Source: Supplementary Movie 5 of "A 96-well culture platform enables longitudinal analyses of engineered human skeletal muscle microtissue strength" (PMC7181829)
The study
The authors cast a 96-well silicone (PDMS) plate in which primary human muscle progenitor cells in a hydrogel form small muscle tissues around two flexible vertical micro-posts per well. Post movement is filmed in the dish as a non-invasive readout of contractile force.

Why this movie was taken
It belongs to the force measurements over culture time. It is a series of three bright-field clips, of tissues on Days 7, 10 and 14 of differentiation, given 20 Hz electrical stimulation (the tetanus protocol; square pulses, 5 V, about 10 V/cm) through two needle electrodes placed behind the posts. No drug and no fluorescent marker is described; the red and yellow tints are not reporters. Filmed with an iPhone SE on a microscope, stated as 4X magnification, played 3X fast. The first and last frames carry no day label, clock or scale bar; the clips are presumably shown in day order, one after another, but this is unsure.

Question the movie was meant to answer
Does the micro-post move when the tissue is stimulated, and how does any movement compare between the three culture days?

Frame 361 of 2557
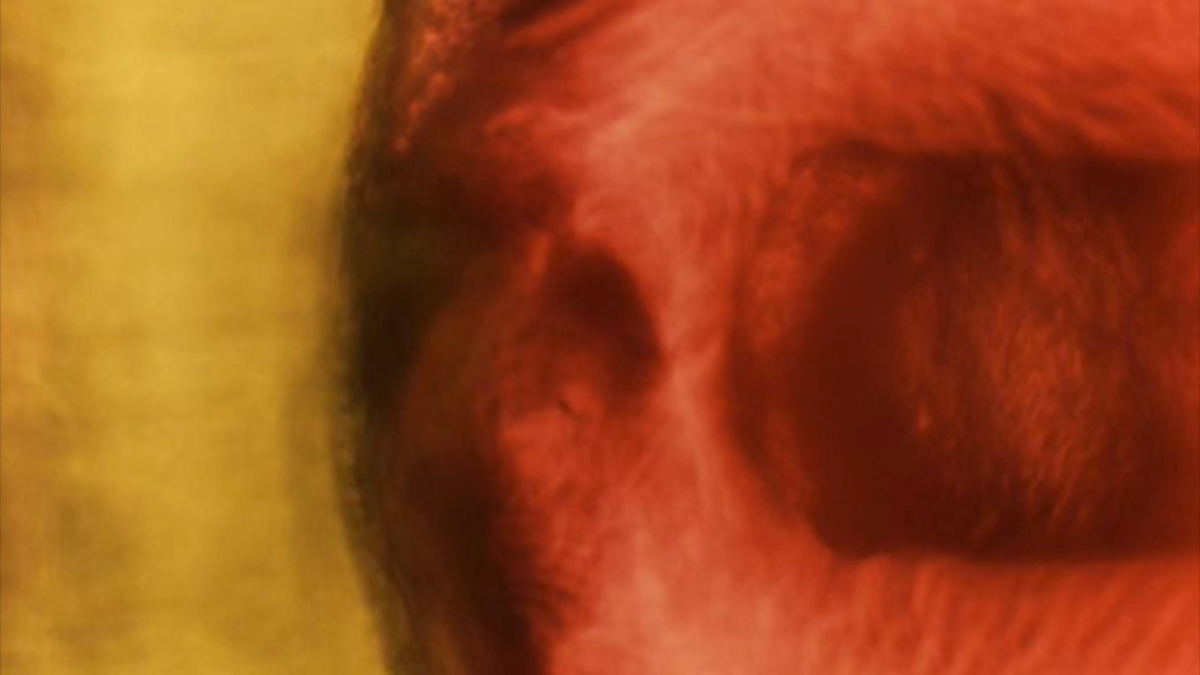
The system is a small engineered human muscle, anchored at each end to a flexible silicone post, and the title just shown gives its age as Day 7 of differentiation. Muscle progenitors fuse in the hydrogel into multinucleated myotubes, and tension between the posts helps align them along the tissue's long axis. In mature myotubes, a stimulus pulse depolarises the membrane, the sarcoplasmic reticulum releases calcium, and myosin pulls on actin. At 20 Hz, calcium should not clear fully between pulses, so twitches fuse into a partly or fully sustained contraction. Each post acts as a spring: the harder the tissue pulls, the further the post bends toward its partner. The experiment asks whether that bending occurs and whether it grows as the contractile machinery matures.

This view shows one end of a well. The dark, round-ended body with the grainy oval face is most likely the post, with the end of the tissue around it; the authors' own tracking movie follows the rounded outer edge of a body like this as the post. The muscle itself lies mainly beyond the frame, toward the partner post, so myotubes and striations are not resolved. The smaller dark oval behind the post may be where the electrode enters. One still cannot distinguish rest from held contraction, so this post position is a provisional reference.

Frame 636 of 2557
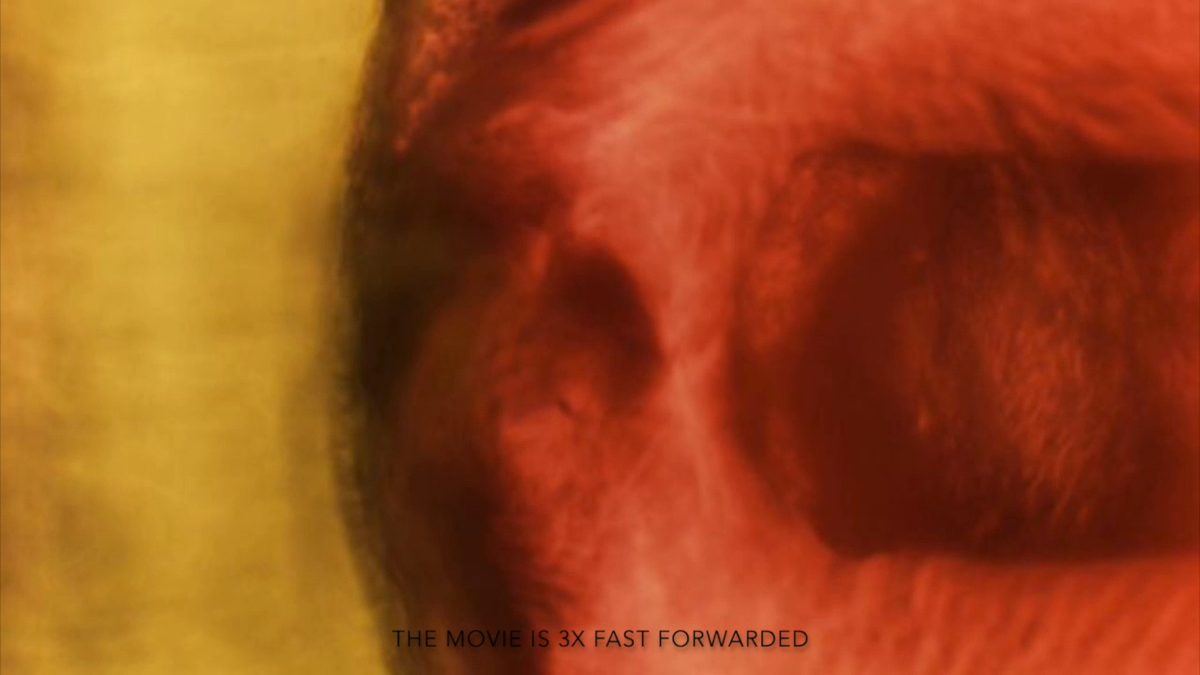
The Day 7 muscle already contracts: it pulls its post toward the partner post twice in this interval and relaxes each time. The pulls are tiny, about 0.8 and then 0.7 percent of the post's width, which is why they are easy to miss by eye. The post's grainy face and rounded end move together, while the smaller dark oval and the material around the post stay fixed, so this is local bending and not a moved dish.

The first pull begins near frame 451 and the second near frame 556, so neither falls in the opening rest. Each rises quickly, keeps climbing slowly for about 30 to 40 frames, then decays more gradually. That sustained shape fits fused tetanus, with repeated calcium release keeping myosin engaged until the pulses stop.

The weak pull is plausible for young human myotubes, which generally have few aligned sarcomeres and immature calcium release. By the end, the post has almost returned to rest, with its last slow recovery still under way.

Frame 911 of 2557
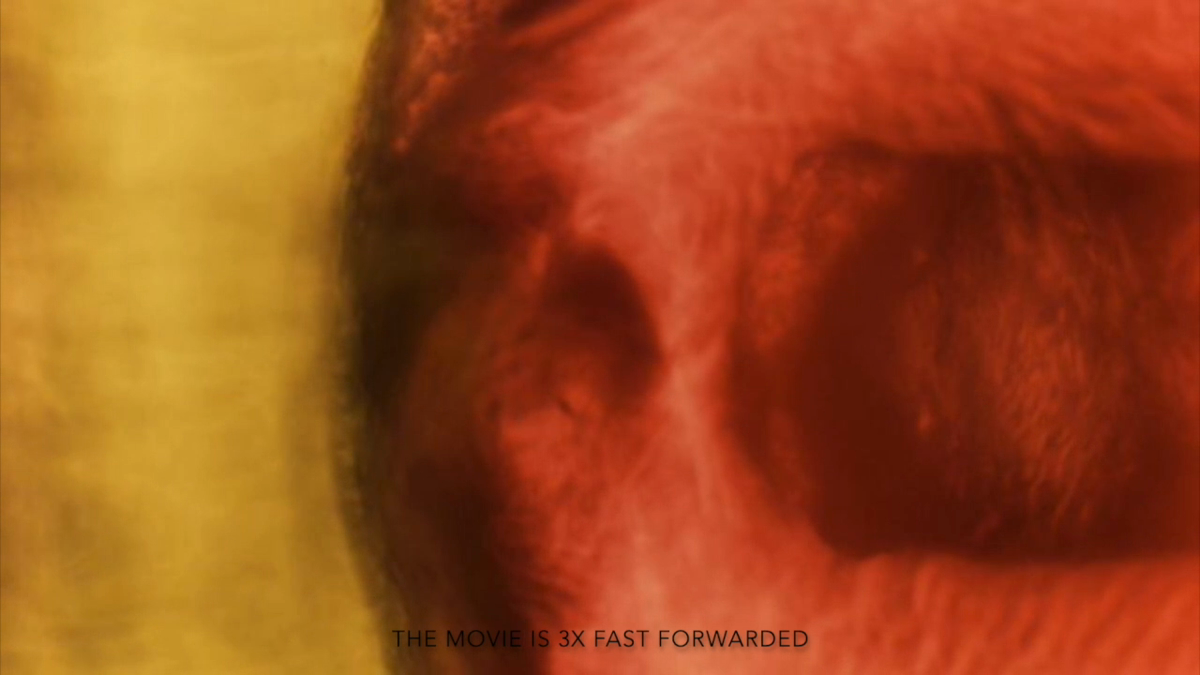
The Day 7 muscle keeps pulling on its post, and each pull is smaller than the last. The third and fourth pulls start near frames 671 and 791 and reach about 0.6 and 0.5 percent of the post's width, down from about 0.8 for the first. A fifth begins near frame 891 and is close to its height as the interval ends. The smaller dark oval and surrounding material again stay still.

The regular spacing, about 100 to 120 frames between starts, fits trains delivered by the stimulator better than spontaneous firing. Between pulls the post recovers to within a small fraction of its starting place, so calcium is cleared and the elastic post re-extends the tissue.

The steady loss of travel suggests that these young myotubes tire, or that fewer of them respond to each train. Falling calcium release or failing membrane excitation could do this, but a weakening field or a slight yielding of the tissue at its anchor could look the same.

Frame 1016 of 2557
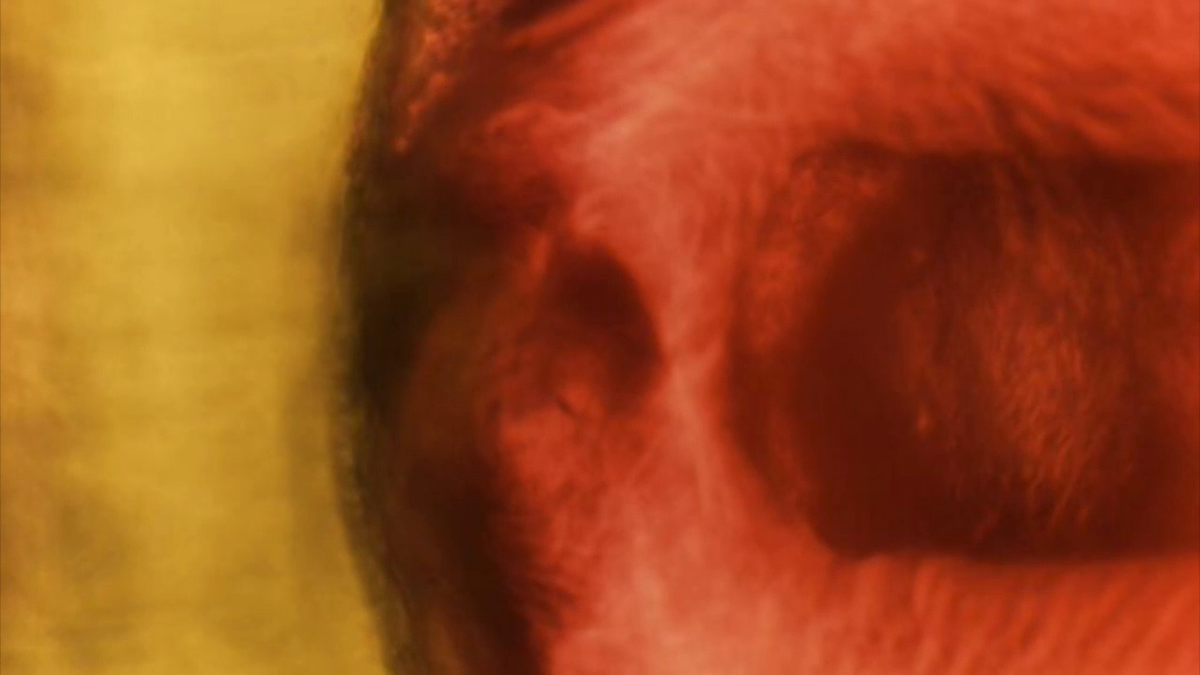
The Day 7 muscle holds its fifth pull briefly and then relaxes, ending its record at rest. The post peaks near frame 921 at about 0.4 percent of its width, a little over half of the first pull's travel, and is nearly back by frame 960. It then stays put until the clip ends, while the smaller dark oval behind it has not moved at all.

The release is slower than the onset. That is expected if calcium uptake, cross-bridge detachment and tissue viscosity set the pace of relaxation, while a field pulse activates many myotubes at once.

Five small, sustained, reversible pulls show that Day 7 tissue is already excitable and contractile, but weak. Their decline is the other clear feature: the muscle keeps responding, yet gives less each time. The cause of that fade is not visible here.

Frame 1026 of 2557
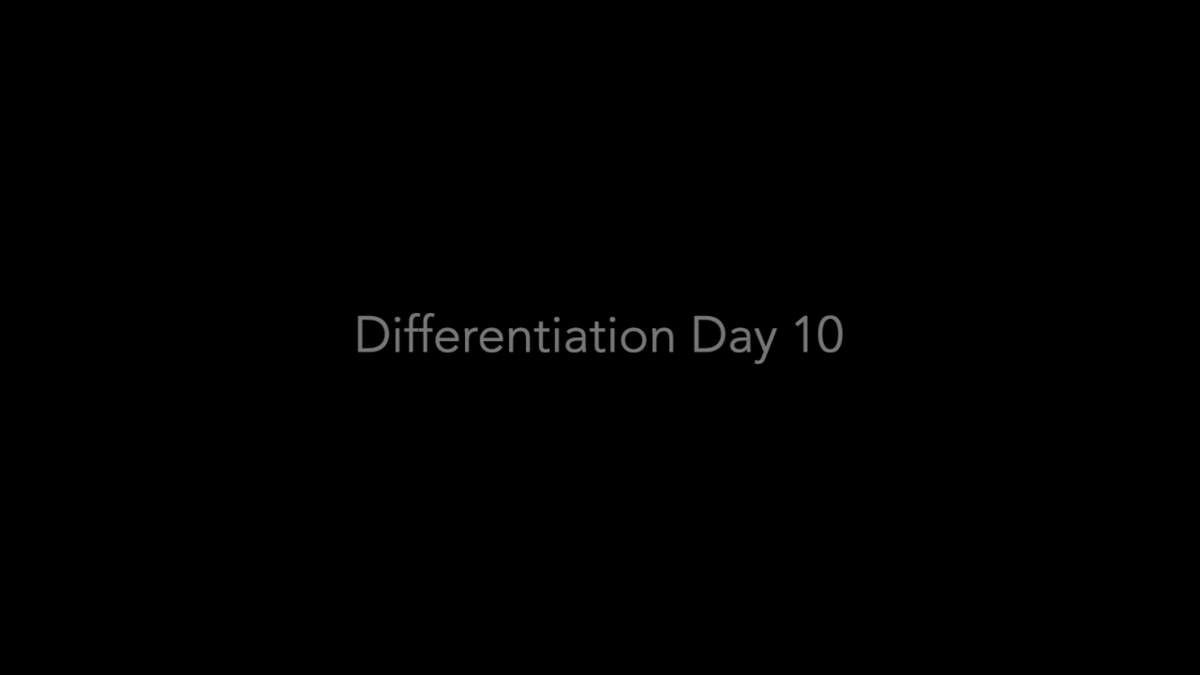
The Day 7 muscle's record ends with its post at rest, and a title now introduces Day 10 of differentiation. No muscle is in view, so nothing can yet be said about Day 10 contraction.

The comparison starts from five weak pulls on Day 7, falling from about 0.8 to 0.4 percent of the post's width. Over three more days, cultured human myotubes generally assemble more sarcomeres and handle calcium better; in other human engineered muscles, calcium transients and tetanic force both grow with time in culture (PMC4337710). The Day 10 muscle would therefore probably pull harder, shifting the post further toward its partner, and might sustain its force better across repeated trains.

Its resting position will need its own baseline, because passive tension and framing may differ from Day 7.

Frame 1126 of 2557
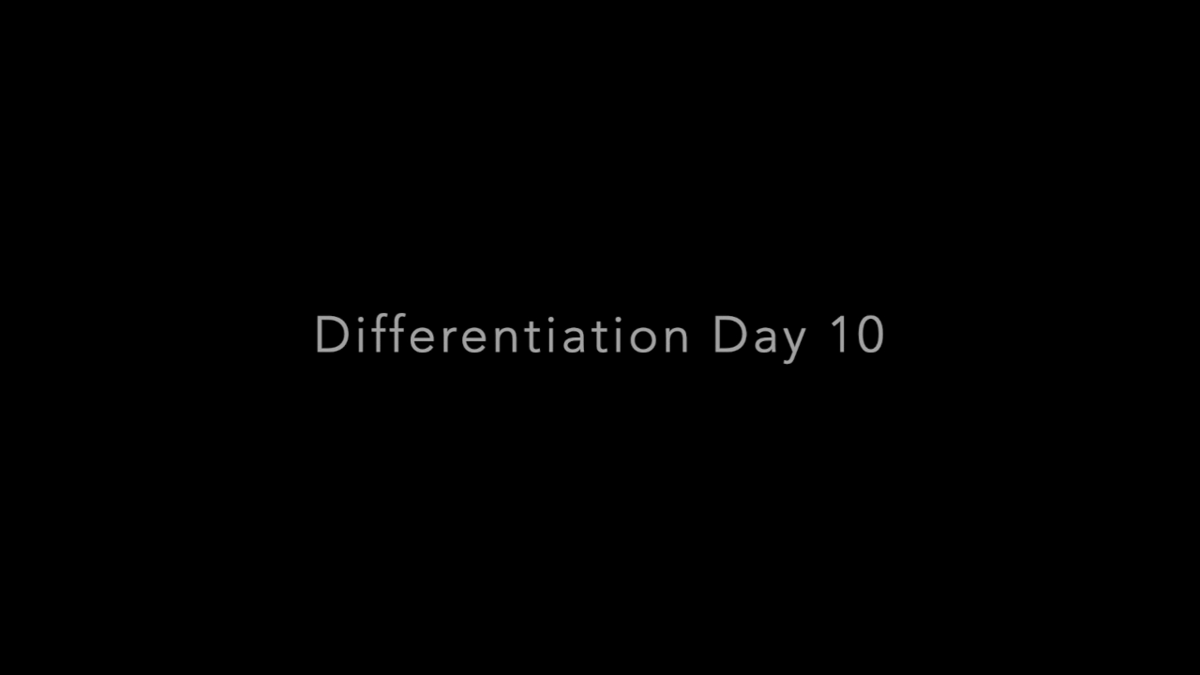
No muscle is in view during this interval, only the Day 10 title, so the system's behaviour at this age is still unobserved and the comparison with Day 7 has not advanced. The title marks a gap of about three days in culture, not continuous recording, so whatever the myotubes did between the two ages happened unseen.

When the tissue appears, the informative sign will be the post's rounded end and grainy face moving together toward the partner post, holding while the pulses continue, then springing back when they stop. Movement of the whole view would instead point to a disturbed dish or camera. A larger excursion than on Day 7 would fit stronger active force, provided post stiffness and the tissue's height on the post are similar, since the same force bends a post more when applied nearer its free tip.

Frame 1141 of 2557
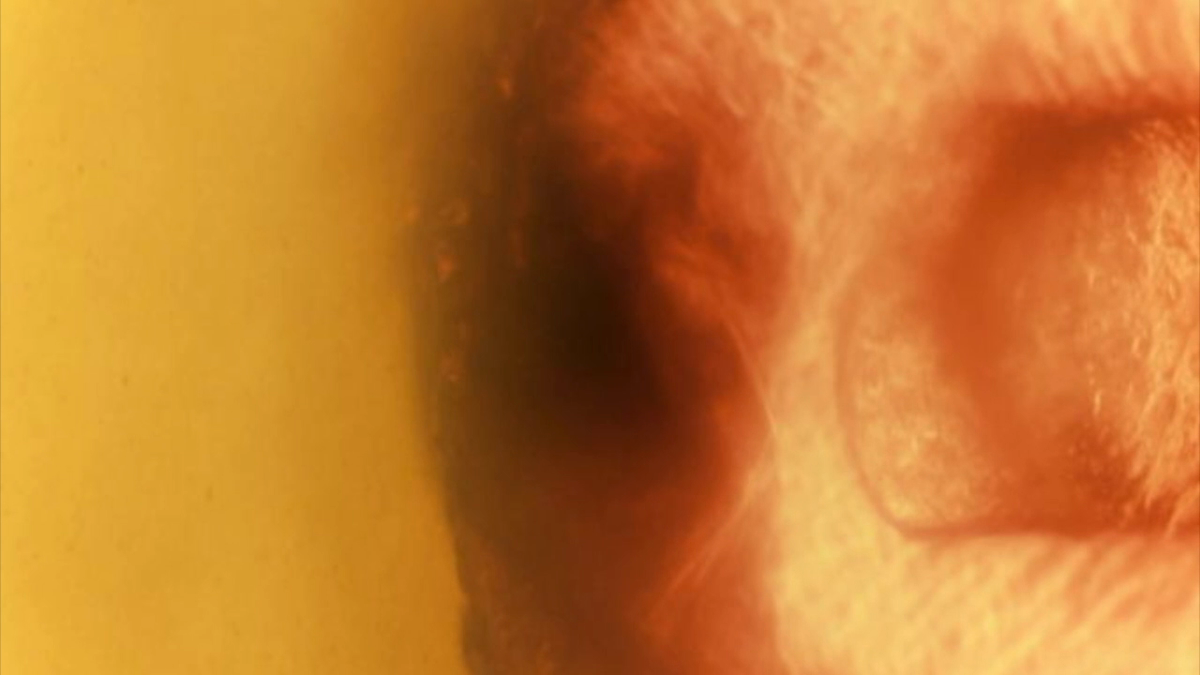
The Day 10 muscle's anchor is now in view: a sharply outlined, round-ended body with a coarse, grainy face, most likely the post with the end of the tissue wrapped around it. The muscle that loads it lies mainly beyond the frame, toward the partner post.

Behind the post, a dense, dark band with fine curved strands along its inner side probably belongs to the end of the well, near where the electrode sits. The strands could be cells or matrix left attached there as the gel compacted; compaction generates the passive tension that helps align myotubes. The streaked material to either side of the post is probably the well floor, which looks similar in the authors' wider view of a whole tissue. None of this can be called contractile, since no striations are resolved.

The layout matches Day 7, which supports the same reading of the post there. The tissue has only just appeared, so this is a provisional Day 10 baseline. Active pull should carry the outline and the grainy face together toward the partner post.

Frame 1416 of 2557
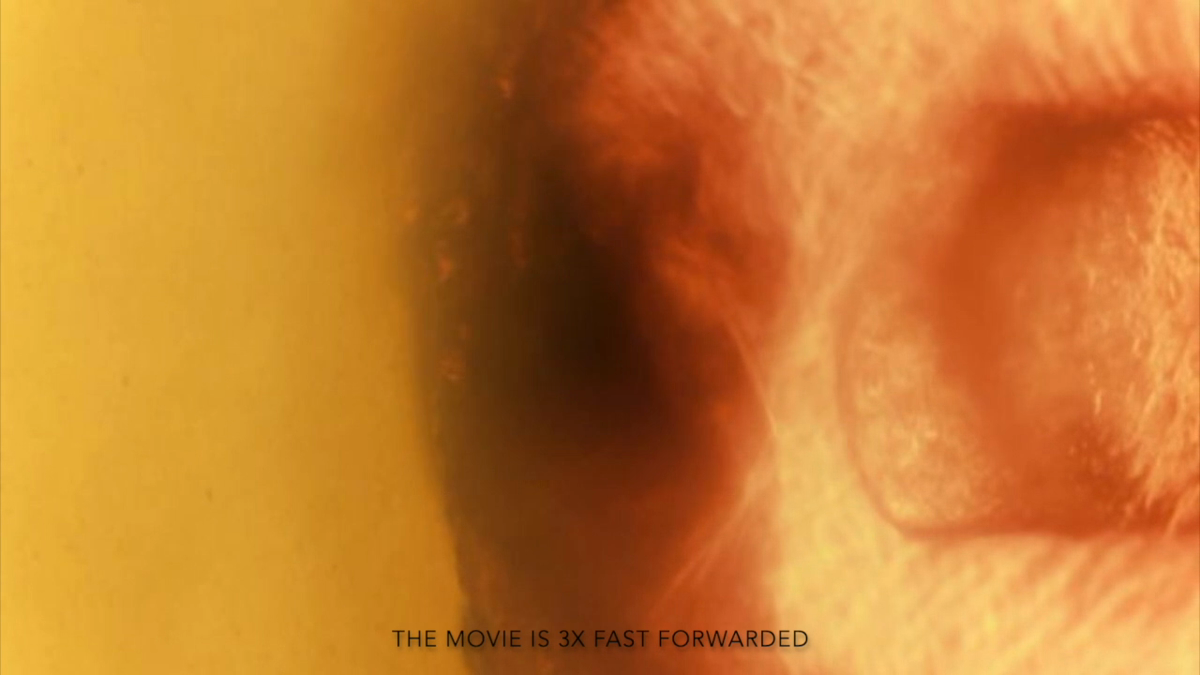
The Day 10 muscle now contracts strongly, twice, and relaxes each time. The post bends toward its partner by about 4.0 percent of its width in the first pull, starting near frame 1211, and by about 3.8 percent in the second, starting near frame 1306. The dark band behind it stays in place, so this is local bending and not a disturbed dish.

The post's outline and grainy face move together by nearly the same amount. Each pull is more than half developed within about ten frames, climbs slowly until release, and then decays more gradually than it rose.

If these are evoked tetani, calcium released during each train lets myosin shorten the myotubes; calcium reuptake then ends the pull, and the elastic post restores length. The first pull is about five times that on Day 7, relative to post width, which fits a large gain in contractile machinery and calcium release over three days. The second is slightly smaller than the first, so some loss between trains may be starting, though two pulls cannot establish it.

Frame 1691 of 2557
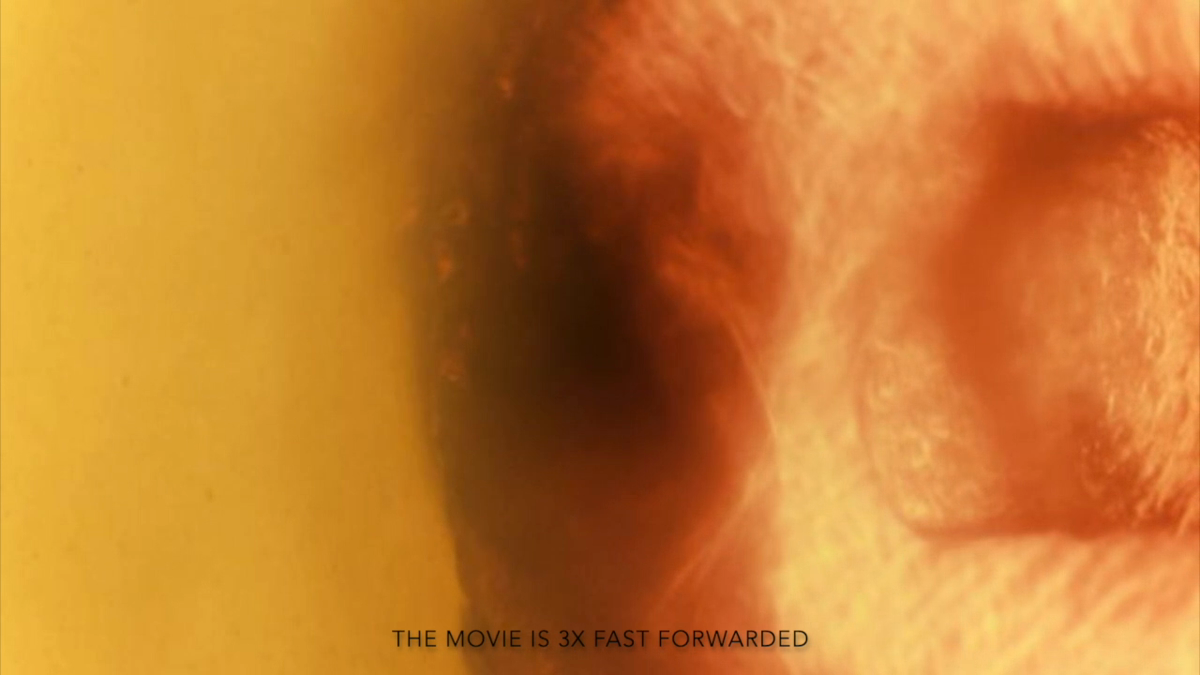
The Day 10 muscle completes two more pulls and is well into a fifth as the interval ends. The third and fourth start near frames 1431 and 1546 and bend the post by about 3.6 and 3.3 percent of its width, continuing a gradual decline from 4.0. The fifth starts near frame 1671 and is still building when last seen. Part-way positions between peak and rest are phases of these cycles, not separate weak contractions.

After each pull the post returns to very near its starting place, so calcium is cleared well enough for its elasticity to re-extend the tissue without lasting shortening. The falling travel suggests mild fatigue across trains, perhaps through less calcium release or fewer responding myotubes, although a weaker field or a yielding anchor could contribute.

The dark band and its curved strands stay put while the post moves, so the strands probably lie outside the main line of pull, as slack or fixed cells or matrix. The grain on the post stays in focus throughout, giving no sign of marked tilt.

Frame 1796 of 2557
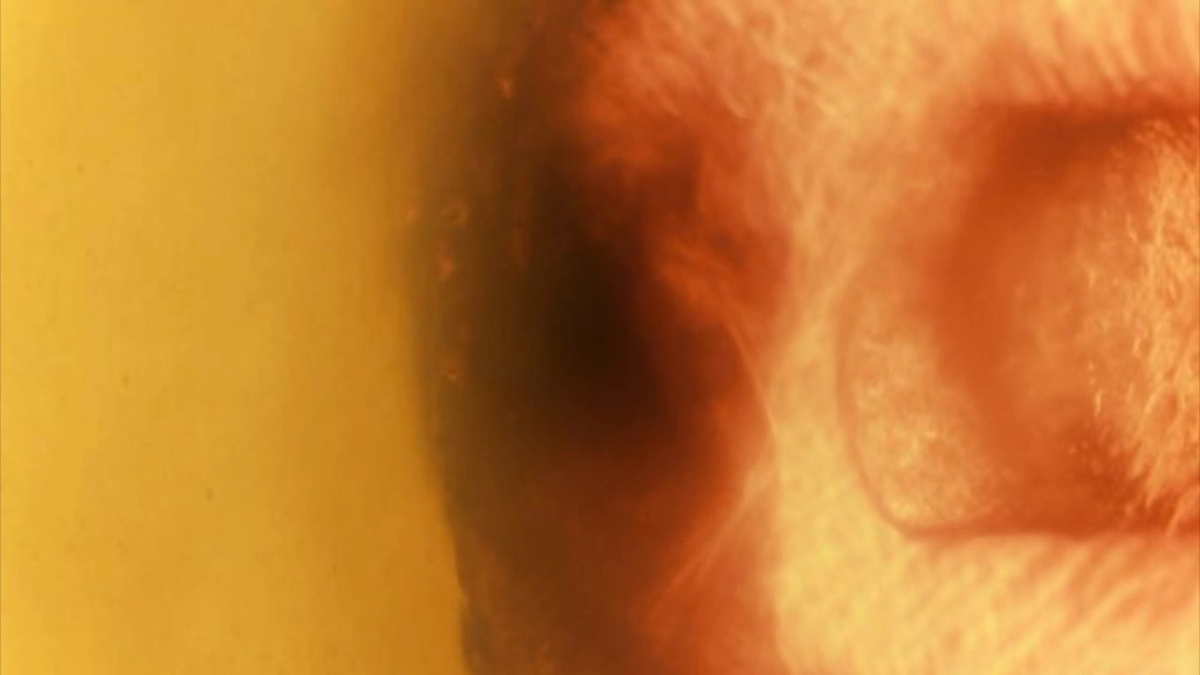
The Day 10 muscle finishes its fifth pull, and the post springs back to rest. The post is already well displaced at the start, climbs slightly to a peak near frame 1711 at about 3.2 percent of its width, is half relaxed by about frame 1726, and settles by about frame 1750.

The slow climb up to the release fits a sustained tetanus, in which repeated pulses keep calcium raised and myosin takes up slack in the tissue's elastic elements. The return probably marks the end of the train: the sarcoplasmic reticulum takes up calcium, myosin heads detach, and the post stretches the myotubes back. It takes longer than the onset, as expected if these steps and tissue viscosity limit relaxation.

Near-complete recovery argues against lasting contracture. Travel has nevertheless fallen by about one fifth over the five pulls, a gradual loss that fits mild fatigue but does not prove it. On Day 7 the same number of pulls cost nearly half the travel, so the older tissue sustains its response better.

